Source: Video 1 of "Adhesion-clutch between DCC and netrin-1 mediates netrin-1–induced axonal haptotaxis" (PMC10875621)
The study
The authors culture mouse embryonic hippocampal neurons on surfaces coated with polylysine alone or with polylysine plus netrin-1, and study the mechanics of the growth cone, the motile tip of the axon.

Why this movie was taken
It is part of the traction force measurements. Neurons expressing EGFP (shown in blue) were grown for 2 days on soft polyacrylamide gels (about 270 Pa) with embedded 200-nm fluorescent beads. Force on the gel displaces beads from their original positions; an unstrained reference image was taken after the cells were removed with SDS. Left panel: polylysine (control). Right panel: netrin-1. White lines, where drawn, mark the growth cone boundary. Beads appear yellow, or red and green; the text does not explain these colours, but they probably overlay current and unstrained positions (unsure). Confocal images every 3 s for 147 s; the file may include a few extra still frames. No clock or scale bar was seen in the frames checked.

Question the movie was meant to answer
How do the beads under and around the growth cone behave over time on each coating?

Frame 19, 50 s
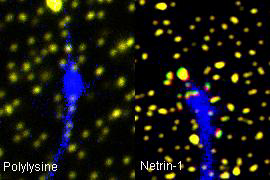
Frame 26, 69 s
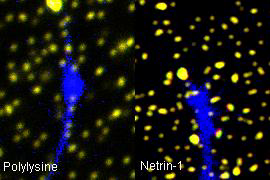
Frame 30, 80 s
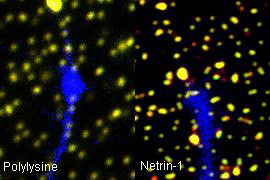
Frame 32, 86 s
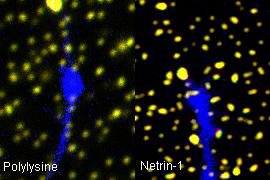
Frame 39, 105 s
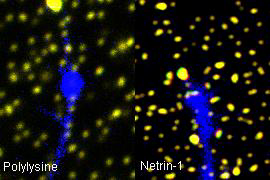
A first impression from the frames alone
The netrin-1 cone and its neck shorten the gel as one contractile unit, with front beads moving back and rear beads moving forward. Seen: the tip and front-margin beads shift rearward. The bead beside the shaft, and later the bead across the shaft and one under the axon, shift forward. Two beads within the EGFP-filled domain, between these groups, show little or no separation. A simple picture of a front clutch pulling rearward does not predict a rear set of forward-pulling adhesions within the same small area. Inference: a contractile element, probably myosin II, spans the cone and proximal axon, with a neutral zone between. The counterforce to tip traction would then be borne locally and not far back along the axon.

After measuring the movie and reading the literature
Growth cone pulls the gel inward, patchily
In one growth cone on netrin-1 the gel under the front is pulled backward while two well-tracked spots, one in the cone's rear and one under the axon just behind it, are pulled forward; the spots act at different times and most rear spots barely move, and inward pulling of this kind is already known in other neurons.

Limits first. This is one cone on netrin-1, and the rear half of the finding rests on two strongly moved, well-tracked beads. Myosin II cannot be tested here. A second wild-type cone repeats the forward rear beads but not the rearward front.

What is seen is real. By the end 12 of 14 beads under the front have moved backward, up to 3.4 pixels (about 0.24 um). One of 4 beads in the rear of the cone has moved forward by 2.1 pixels, and 3 of 3 along the axon have moved forward, one by 2.8 and two barely above the noise. Of 35 distant beads, 34 stay within the limit. Field offset is at most 0.06 pixel, and late against early images of the same channel agree. Drift and overlay error are not the cause.

EGFP marks only the core of the cone. In the authors' wider outline, copied by hand, the bead beside the shaft lies inside the cone, and side beads move inward. Only the axon beads lie clearly behind it. The pattern is mostly an inward pull within a growth cone, seen before in DRG neurons.

An elastic model with front sources only predicts almost no motion at the rear. Rear sources restore the direction, but improve prediction of held-out beads only slightly and worsen it in the quiet phase. Some local opposition to the tip force is a reasonable inference; its size is not known.

One contractile unit is unlikely. Tip and neck rise together, but the neck stays displaced for about 30 s after the front relaxes. The axon bead joins from frame 42. Frame-to-frame changes are weakly linked, and a bead at the shaft edge between neck and axon does not move. Separate adhesions loaded at different times fit better. Forward drag by an advancing shaft remains a serious rival.

In Video 4, the wild-type cone has 3 of 16 nearby beads forward, at or behind the cone base, and 2 rearward, neither at the tip. The shootin1 knockout has one strong forward rear bead and one rearward tip bead. Polylysine has one rearward front bead and none forward at the rear. One or two cells per condition say nothing about netrin-1 or shootin1 dependence.

The paper reports average stress magnitude and single-bead kymographs; Fig. 1D shows the opposed shifts without comment. What may be left as new is the late, patchy forward pull behind the cone. A practical point, by inference: averaging force vectors, as this laboratory has described, would cancel opposed tractions.

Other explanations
1. Neck or shaft moving forward, towed by the cone or by cytoskeletal flow, and dragging its own adhesions: about 25%. For: Video 4 WT has forward shaft beads without a rearward front; bulk forward motion behind a convergence zone is a published model. Against: in Video 1 neck and front first rise together. Beads alone hardly separate this from the kept reading.
2. One contractile unit spanning cone and proximal axon (first reader): about 10%. For: anticorrelated levels, small-displacement middle (2 of 3 beads still). Against: neck outlasts front by about 30 s, axon joins from frame 42, weak frame-to-frame coupling, most rear beads hardly move, shaft-edge bead (200,146) between neck and axon 0.04 px.
3. Elastic reaction to front traction alone: about 3%. Wrong sign and near-zero prediction at rear beads.
4. Drift, channel offset, display: about 2%. Offset up to 0.06 px; red-to-red agrees; the red glitch at frames 30-31 is outside the decisive frames.

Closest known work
Nearest: PMC4624864 (opened). Rat DRG growth cones on 150-400 Pa gels: average stress directed inward to the neck, 'a contractile stress contained within the growth cone', plus a net force balanced by axon tension; stress peaks fluctuate through adhesion turnover. Same: inward pattern, patchy timing. Differs: DRG, side peaks, 10 datasets averaged; no forward pull under the axon in the passages read.
PMC11524947 (opened): active-fluid model; tractions on the two sides of a convergence zone balance in crawling cells, and growth cones are likened to these. Theory, no bead map of hippocampal cones in the passages read.
PMC6275320 (opened): review; leading-edge contraction pulls the central domain forward, countered by the axon.
PMC6080949 (opened): same laboratory; bead force vectors under a cone averaged into one, which would cancel opposed vectors.
O'Toole 2015 (Biophys J) and Koch 2012: cited in those papers, not opened.
Left as new: only the late, patchy forward pull behind the cone base in hippocampal cones.

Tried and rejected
Intensity-centroid tracking gave false 4-6 px vectors near bright beads and the label; replaced by template matching. Automatic outline extraction failed, so its 'inside outline' entries are void; a hand-copied frame-1 outline was used. Fits leaving out the large rear beads still gave rear counterforce, but regularisation can create it. My first version said Video 4 WT front beads went rearward by up to 0.6 px: wrong. Dense tracking shows the rearward beads are (89,141) and (62,160), mid/rear, 0.9 px, while the foremost bead (66,104) goes slightly forward. Beads start at zero displacement, so either the cone starts nearly unloaded or green is near the first frame; shifts are safe only as changes since frame 5.

